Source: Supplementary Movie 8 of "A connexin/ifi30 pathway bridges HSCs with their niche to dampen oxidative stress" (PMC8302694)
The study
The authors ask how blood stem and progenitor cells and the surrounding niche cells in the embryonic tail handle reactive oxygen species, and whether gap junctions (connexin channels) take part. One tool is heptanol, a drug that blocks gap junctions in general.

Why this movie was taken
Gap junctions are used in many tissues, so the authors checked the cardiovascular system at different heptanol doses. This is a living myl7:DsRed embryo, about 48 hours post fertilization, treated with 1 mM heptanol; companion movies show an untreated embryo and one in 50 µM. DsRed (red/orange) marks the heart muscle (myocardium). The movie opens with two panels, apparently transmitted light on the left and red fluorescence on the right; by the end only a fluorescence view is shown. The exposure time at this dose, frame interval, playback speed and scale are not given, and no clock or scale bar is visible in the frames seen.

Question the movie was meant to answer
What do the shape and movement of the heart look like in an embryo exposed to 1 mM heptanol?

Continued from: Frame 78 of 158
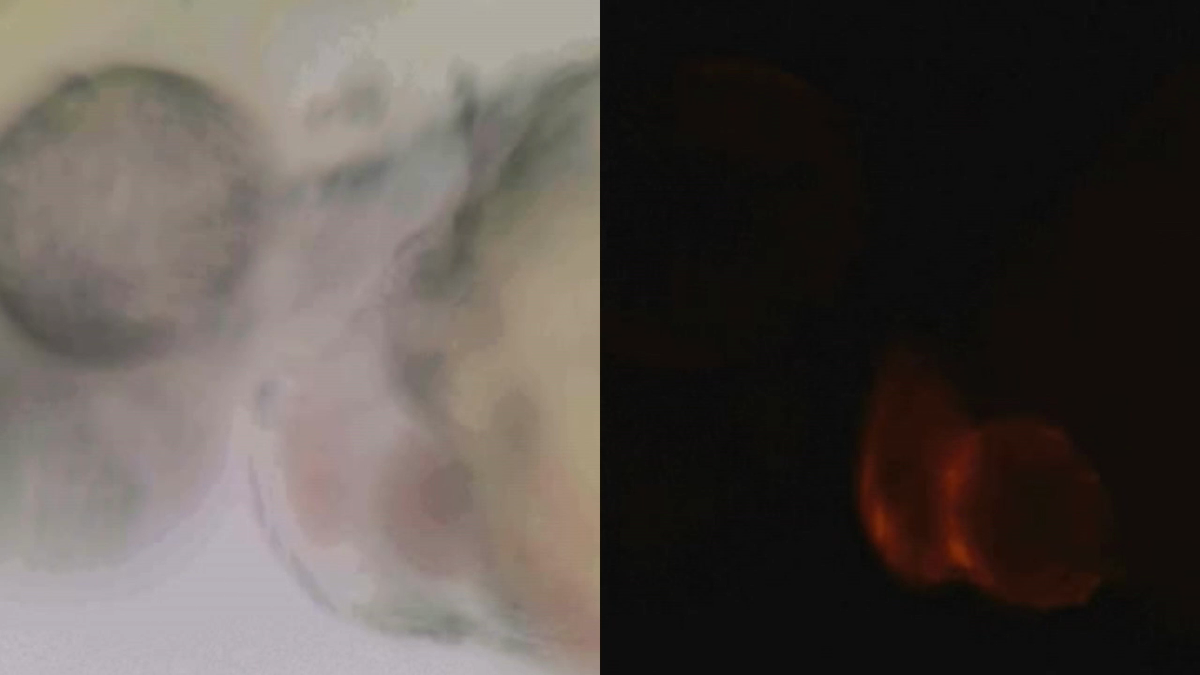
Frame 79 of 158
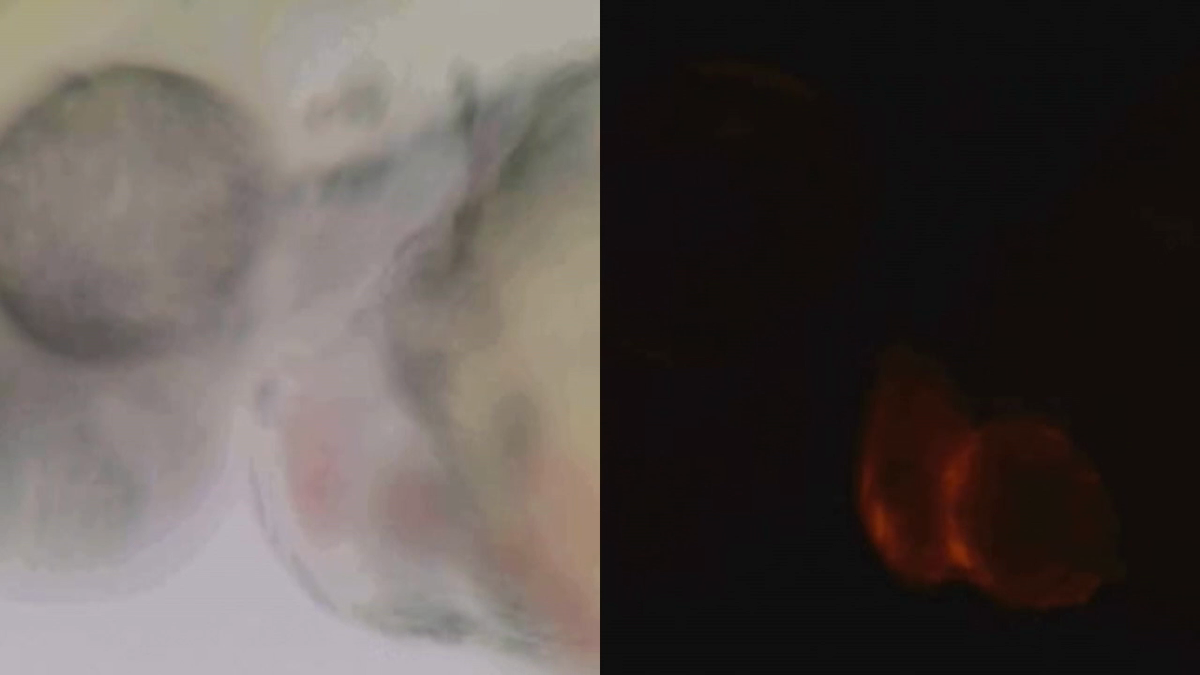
The atrium probably contracts at this step. Its red-cell pool loses about a fifth of its dark area and draws away from the upper and lower atrial margins, the same change seen when it shrank at frames 37 and 46. Image texture also resets across the whole embryo, as it did at frames 49 and 64, but the atrium changes more than twice as much as the eye, the yolk or the ventricle, so the reset does not easily explain it.

The ventricular pool looks redder, but that shift comes with the reset and the ventricle does not widen, so blood crossing the canal is not shown. The DsRed-marked atrial wall does not draw in and the canal between the chambers stays put. The two signals were also out of step earlier, so this does not rule out a beat.

An atrial contraction after such a long pause fits pacemaking or atrial excitation that survives only intermittently in 1 mM heptanol. A return of the pool to its full size, away from a reset, would confirm it.

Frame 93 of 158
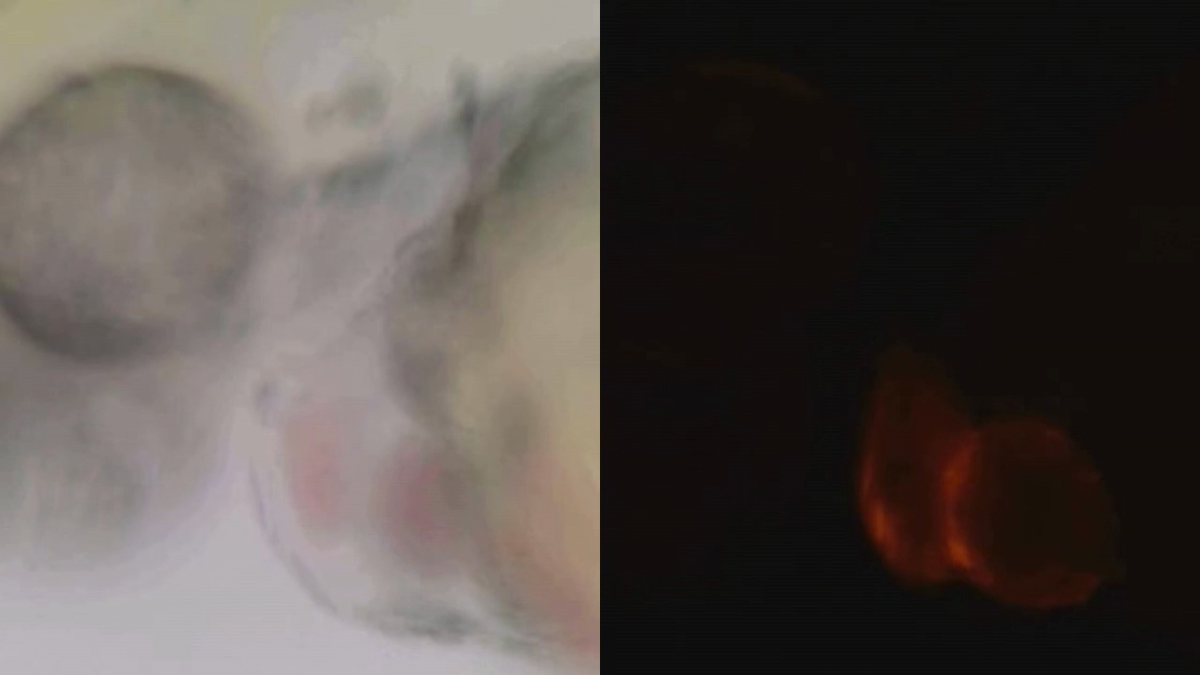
The atrium relaxes and refills in this interval. Its red-cell pool stays small through frame 81, enlarges abruptly at frame 82, is nearly full by frame 85 and then holds steady through frame 93. The two gains are concentrated in the atrium and fall between image resets, so they are a real movement of blood or wall rather than an encoding effect.

With the shrinkage at frame 79, this makes a brief atrial contraction lasting about three frames, one recorded image, followed by refilling and a rest. The refilling blood probably enters from the sinus venosus, though the movie does not show its route, and some backflow from a slack ventricle is possible. The ventricular pool shows no reciprocal change.

The DsRed-marked walls do not move, again out of step with the pools, which suggests the two panels are separate recordings. In 1 mM heptanol the atrium therefore still empties partly from time to time, without a visible ventricular response.

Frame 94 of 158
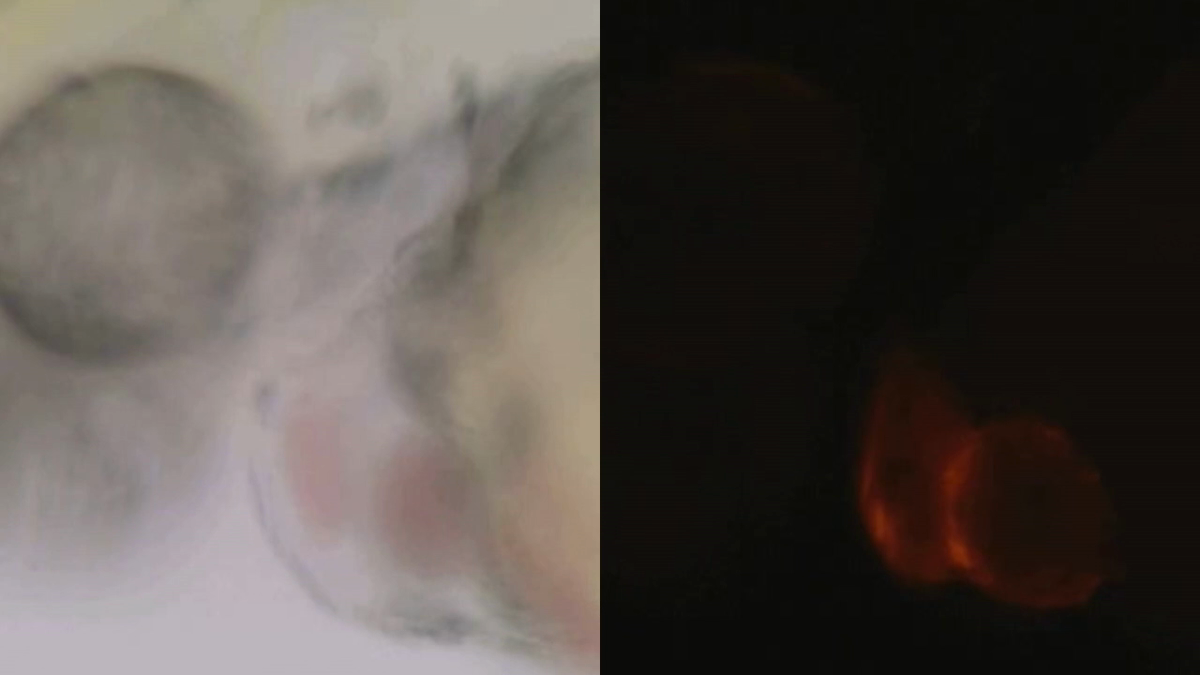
The heart does not visibly beat in this step. Both chambers still hold blood, and the DsRed-marked atrial and ventricular walls and the canal between them keep their outlines. The two red-cell pools turn paler and more even together as the whole image refreshes, again fifteen frames after the last reset, so this is not blood moving or losing oxygen.

The refresh does help with the earlier question. The atrial pool remains broad and rounded in the refreshed image, whereas it was small at frame 79, also just after a reset. That makes delayed encoding a weaker explanation for the atrial gain, and a real shift of red cells into the atrium somewhat more likely. It does not show what moved them: refilling after a weak atrial beat and passive drift through slack muscle both remain possible. Without wall shortening, the myocardium in 1 mM heptanol still appears relaxed and not pumping effectively.

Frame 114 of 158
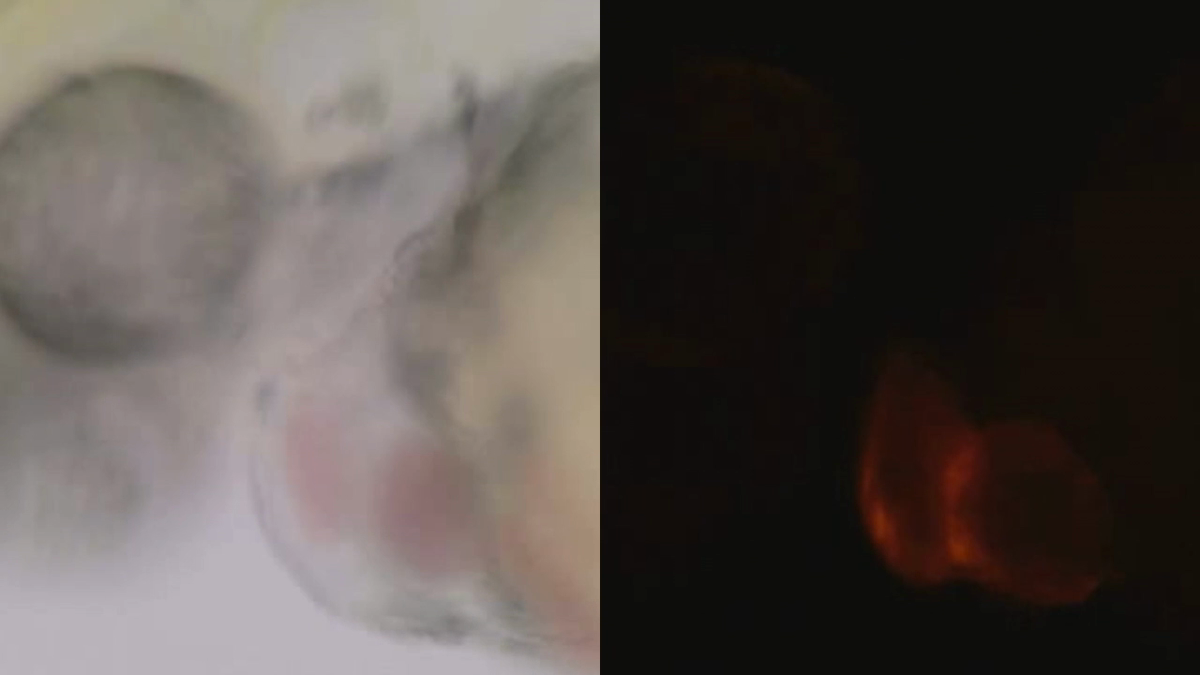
The atrium begins to twitch again after a long rest. Its DsRed-marked wall and the wall it shares with the ventricle have held still since about frame 49 and stay so through frame 111. At frame 112, and through 114, the atrial edge away from the canal flattens and draws in, and the bright wall where the chambers meet becomes broader and straighter. The ventricle keeps its outline.

The change is local to the atrium and its junction, and it follows the image reset at frame 109 by three frames, so encoding explains it poorly. It resembles the smaller twitches at frames 19, 25 and 43. A focus shift remains possible, but should not spare the ventricle. The red-cell pools show no emptying, as expected if the two panels are separate recordings.

The muscle seen in fluorescence was therefore silent for some sixty frames and then became active again. That pattern fits intermittent pacemaking, or intermittent capture of the atrium by it, in 1 mM heptanol. A ventricular response would show that conduction still crosses the canal.

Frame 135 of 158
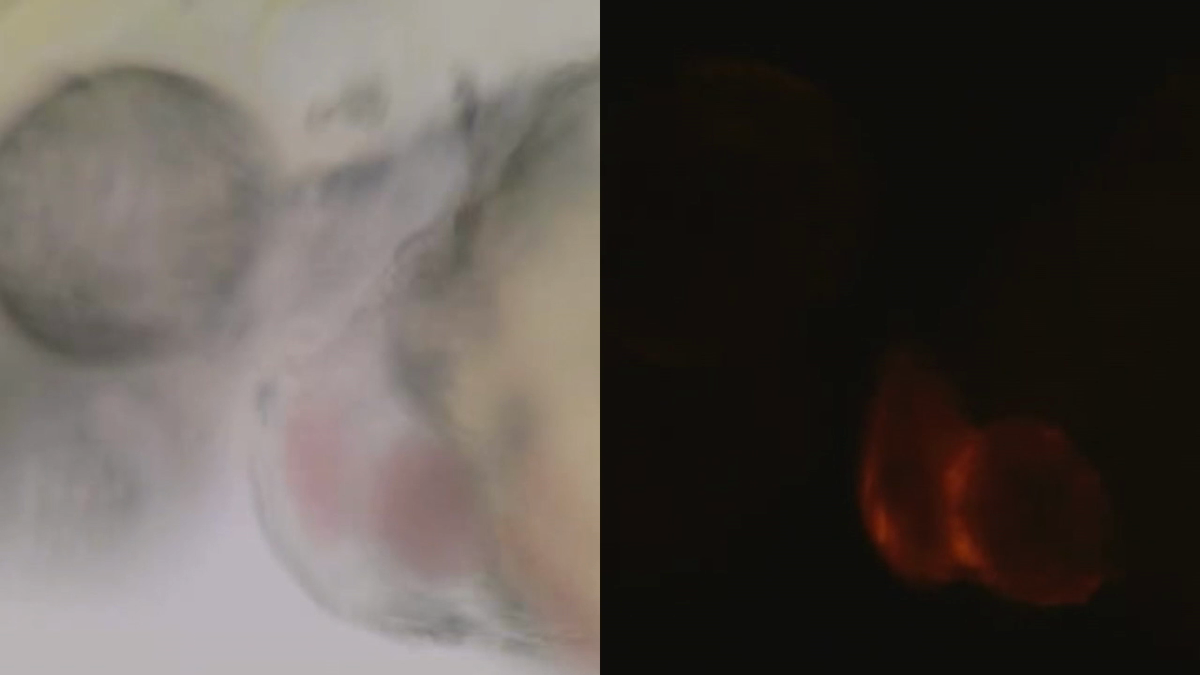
The atrium, or the canal muscle beside it, now twitches repeatedly. The junction relaxes by frames 115 to 117, then the DsRed-marked wall between the chambers shifts toward the atrium and thickens at frames 118 to 120, relaxes, moves slightly at frames 124 to 126, and twitches clearly again at frames 130 to 132. By frame 135 it has returned only partly.

With the twitch at frame 112, this gives movements about six frames apart, one of them weak. Alternate recorded images show rest and contraction, so sampling is too coarse to fix the rate: each twitch fills a single image. Each excursion is about 1 to 3% of the heart's length. Such repeated, reversible motion at one place is contraction rather than drift or focus change.

The ventricle does not narrow with any of these twitches. Its outer edge shifts very slightly at frame 118 and again near frame 132, without following the beats, and its red-cell pool stays put. Excitation either fails at the canal, where conduction is normally slowest, or the ventricle responds too weakly to see. Little blood would move, so effective pumping still appears lost.

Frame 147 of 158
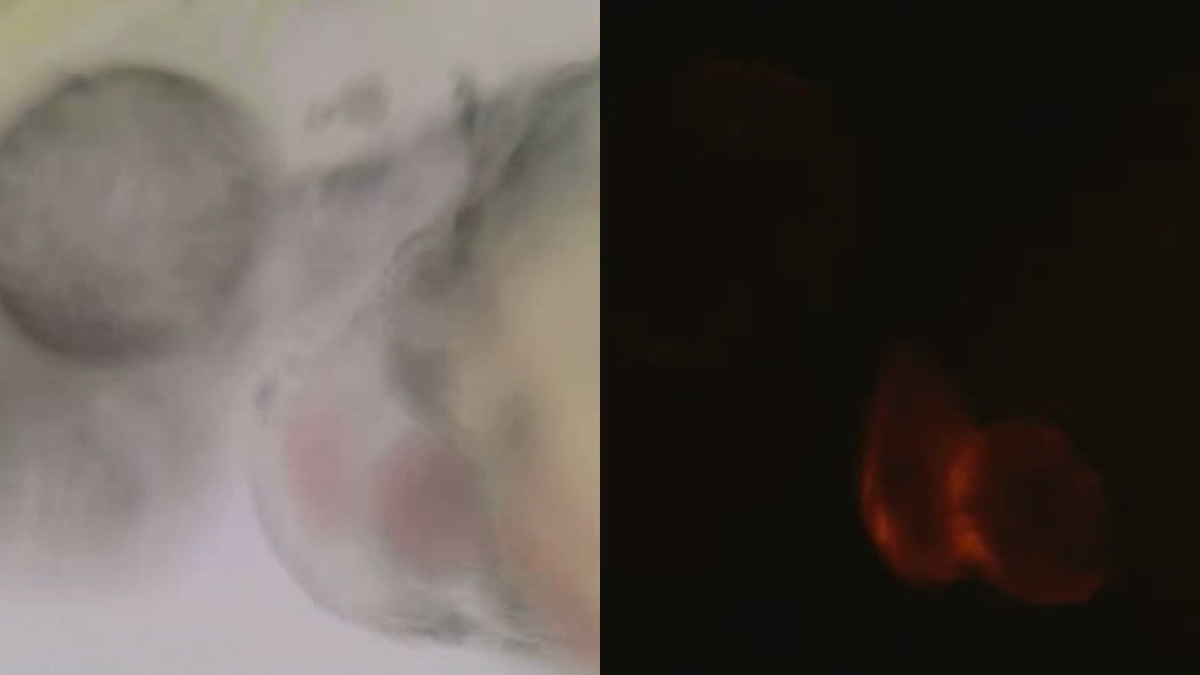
The atrium or adjoining canal muscle gives its two strongest twitches so far. The DsRed-marked wall between the chambers thickens, straightens and folds toward the atrium at frames 136 to 138, and the outline at the lower end of the junction indents. It relaxes from frame 139, then the twitch recurs at frames 145 to 147, away from an image reset.

The canal wall travels about 5% of the heart's length. In the untreated companion the same wall swings by about 16% as the chambers alternate, so the contraction here is clearly weaker or more local. Movement of the canal toward the atrium is what atrial shortening should produce, although activity confined to the canal would look similar from this angle.

Pacemaking and excitable cardiomyocytes therefore persist in 1 mM heptanol. The ventricular outline and both red-cell pools barely change, so any excitation either stops before the ventricle or evokes too little shortening to pump blood effectively. Reduced calcium entry could also weaken the twitch: heptanol blocks calcium channels in the same millimolar range as sodium channels (PMC9321110).

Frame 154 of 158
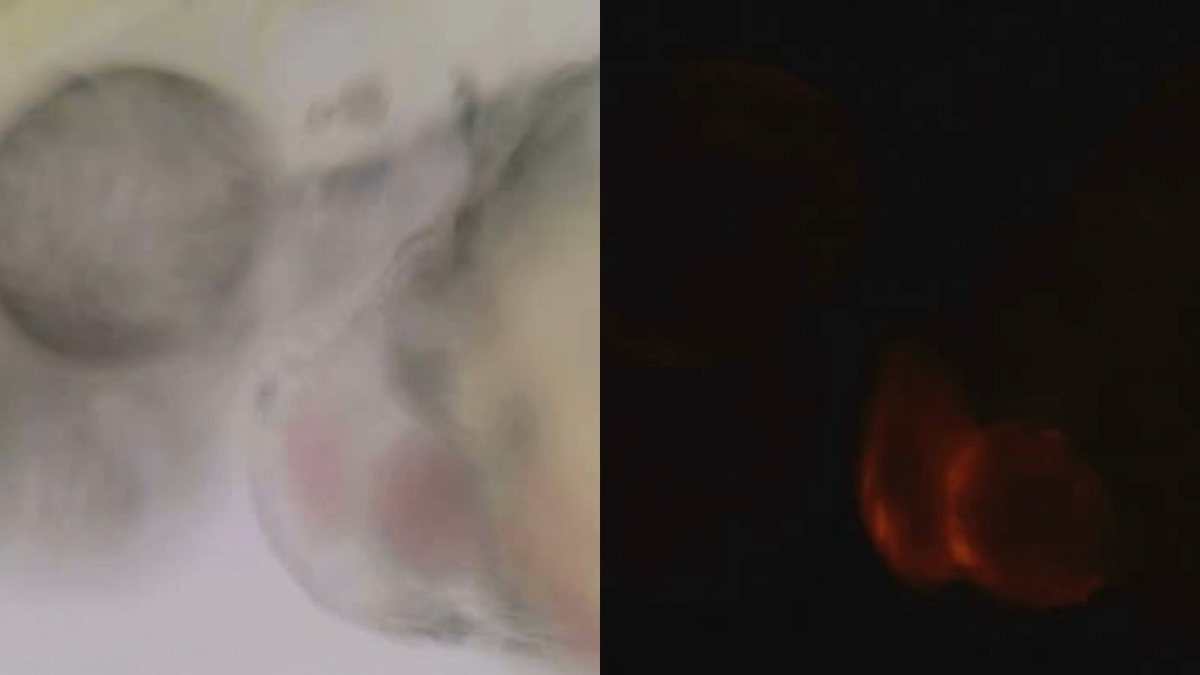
The atrium relaxes again, and it does so quickly. The thick, straight DsRed-marked wall at the junction with the ventricle is already thinner and curved around the atrium by frame 148, one frame after the twitch, and it keeps that rounded shape through frame 154. The background tone changes by frame 151, but the wall had moved before then, so encoding explains this poorly.

Each of the clear twitches since frame 112 has given way to at least partial relaxation by the next recorded image. Fast recovery suggests that the active cardiomyocytes still clear calcium and release their filaments. The spacing between movements has been about six frames from frame 112 to 136, then nine to the twitch at 145. The present rest, seven frames so far, is within that range. Because the heart image is renewed only every third frame, these spacings give no reliable rate.

The ventricular outline and both red-cell pools again stay essentially unchanged, so no ventricular response is visible. In 1 mM heptanol, weak activity at the atrium or canal therefore survives without effective pumping, although the movie cannot separate conduction block from poor ventricular excitability or contractility.

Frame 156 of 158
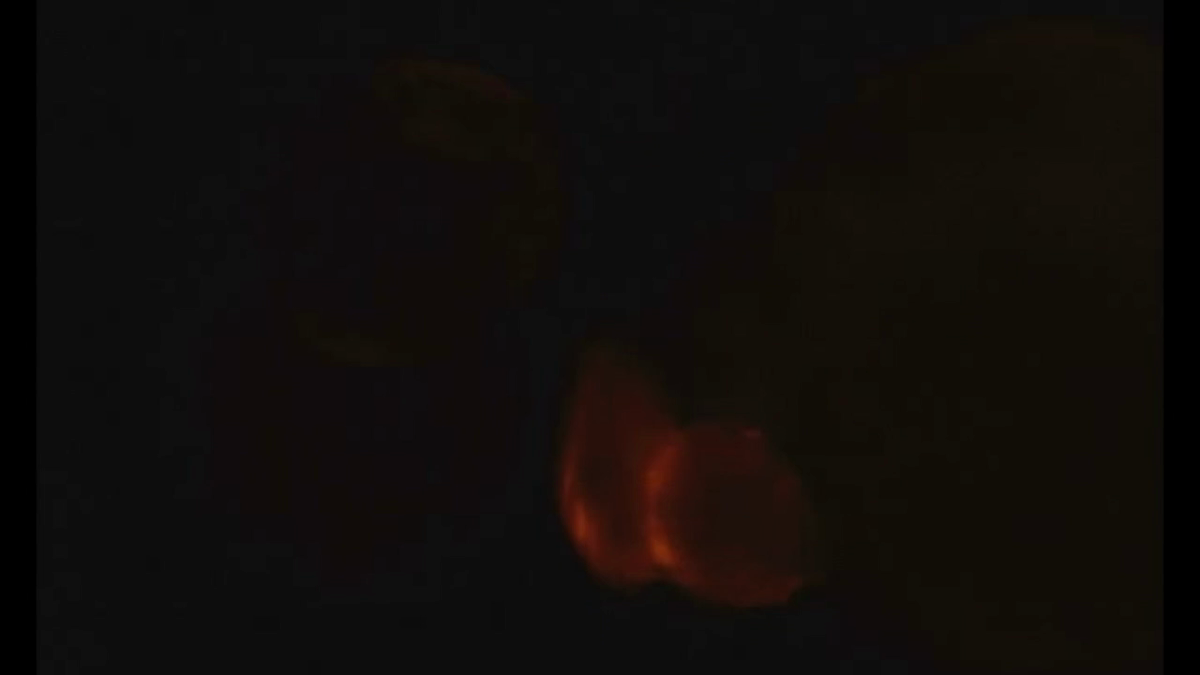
The atrium remains relaxed and no beat is visible over this interval. Its DsRed-marked wall is still rounded, and the wall it shares with the ventricle stays thin and curved around it, as after the twitch at frames 145 to 147. The ventricle keeps its tapered shape toward the outflow tract.

The heart's apparent jump comes from the switch to a single, wider fluorescence view: both chambers shift together with the same size and spacing, so it is neither displacement nor contraction. Once that shift is allowed for, the heart matches the frame before the switch, so the edit shows the same moment in a wider view and does not interrupt the sequence of contractions.

This rest has now lasted nine frames since the junction relaxed at frame 148, somewhat longer than the earlier rests between twitches. With transmitted light gone, blood movement can no longer be followed. The reading stands: in 1 mM heptanol the chambers keep their form, and weak atrial or canal activity survives without visible ventricular pumping.

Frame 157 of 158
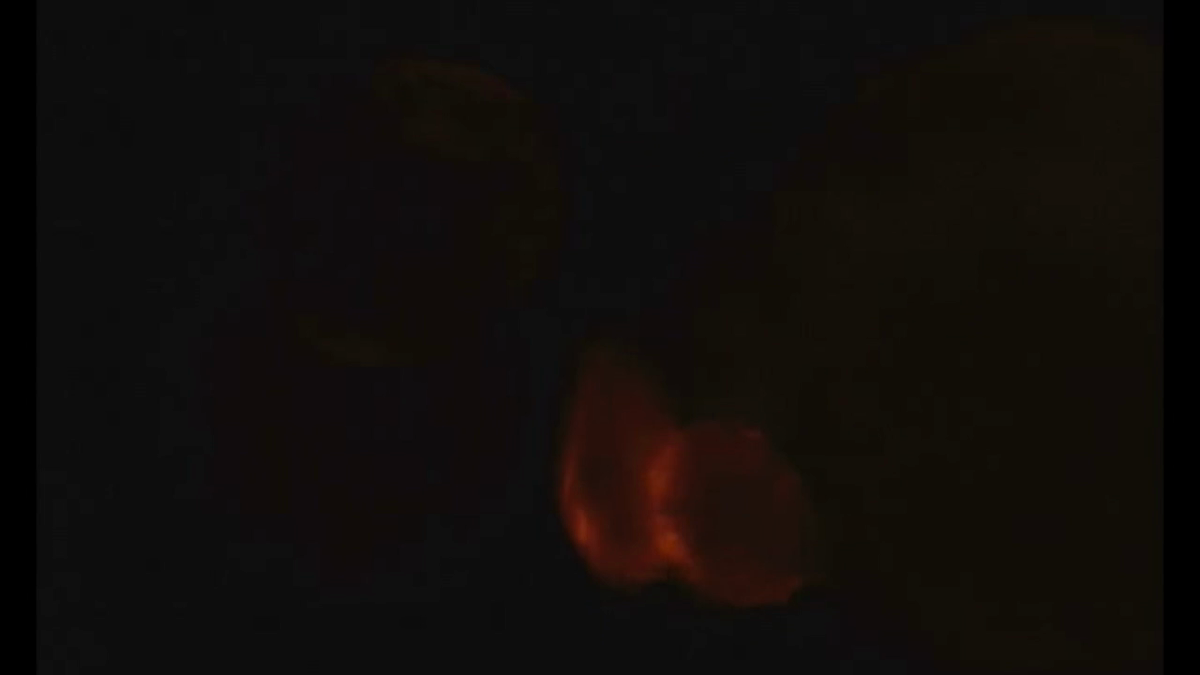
The atrium, or the canal muscle beside it, twitches again. In one frame step, the DsRed-marked wall between the chambers thickens and straightens. Its lower part folds toward the atrium, and the adjoining atrial edge loses its smooth curve. This is the shape change seen most strongly at frames 136 and 145, of similar size to the latter, and it now occurs within one continuous fluorescence view, so the panel switch cannot explain it.

The twitch starts twelve frames after the last one, against six to nine frames for the earlier intervals in this run. The activity is therefore recurrent but not evenly spaced, at least as sampled here. Irregular pacemaking, intermittent capture of the atrium, or beats missed between images would all give this pattern.

Some pacemaking and local excitation survive in 1 mM heptanol. The ventricle's outer wall and the atrium's far wall barely move, so the contraction stays local and probably pumps little blood. Block at the canal and poor ventricular contractility remain indistinguishable.

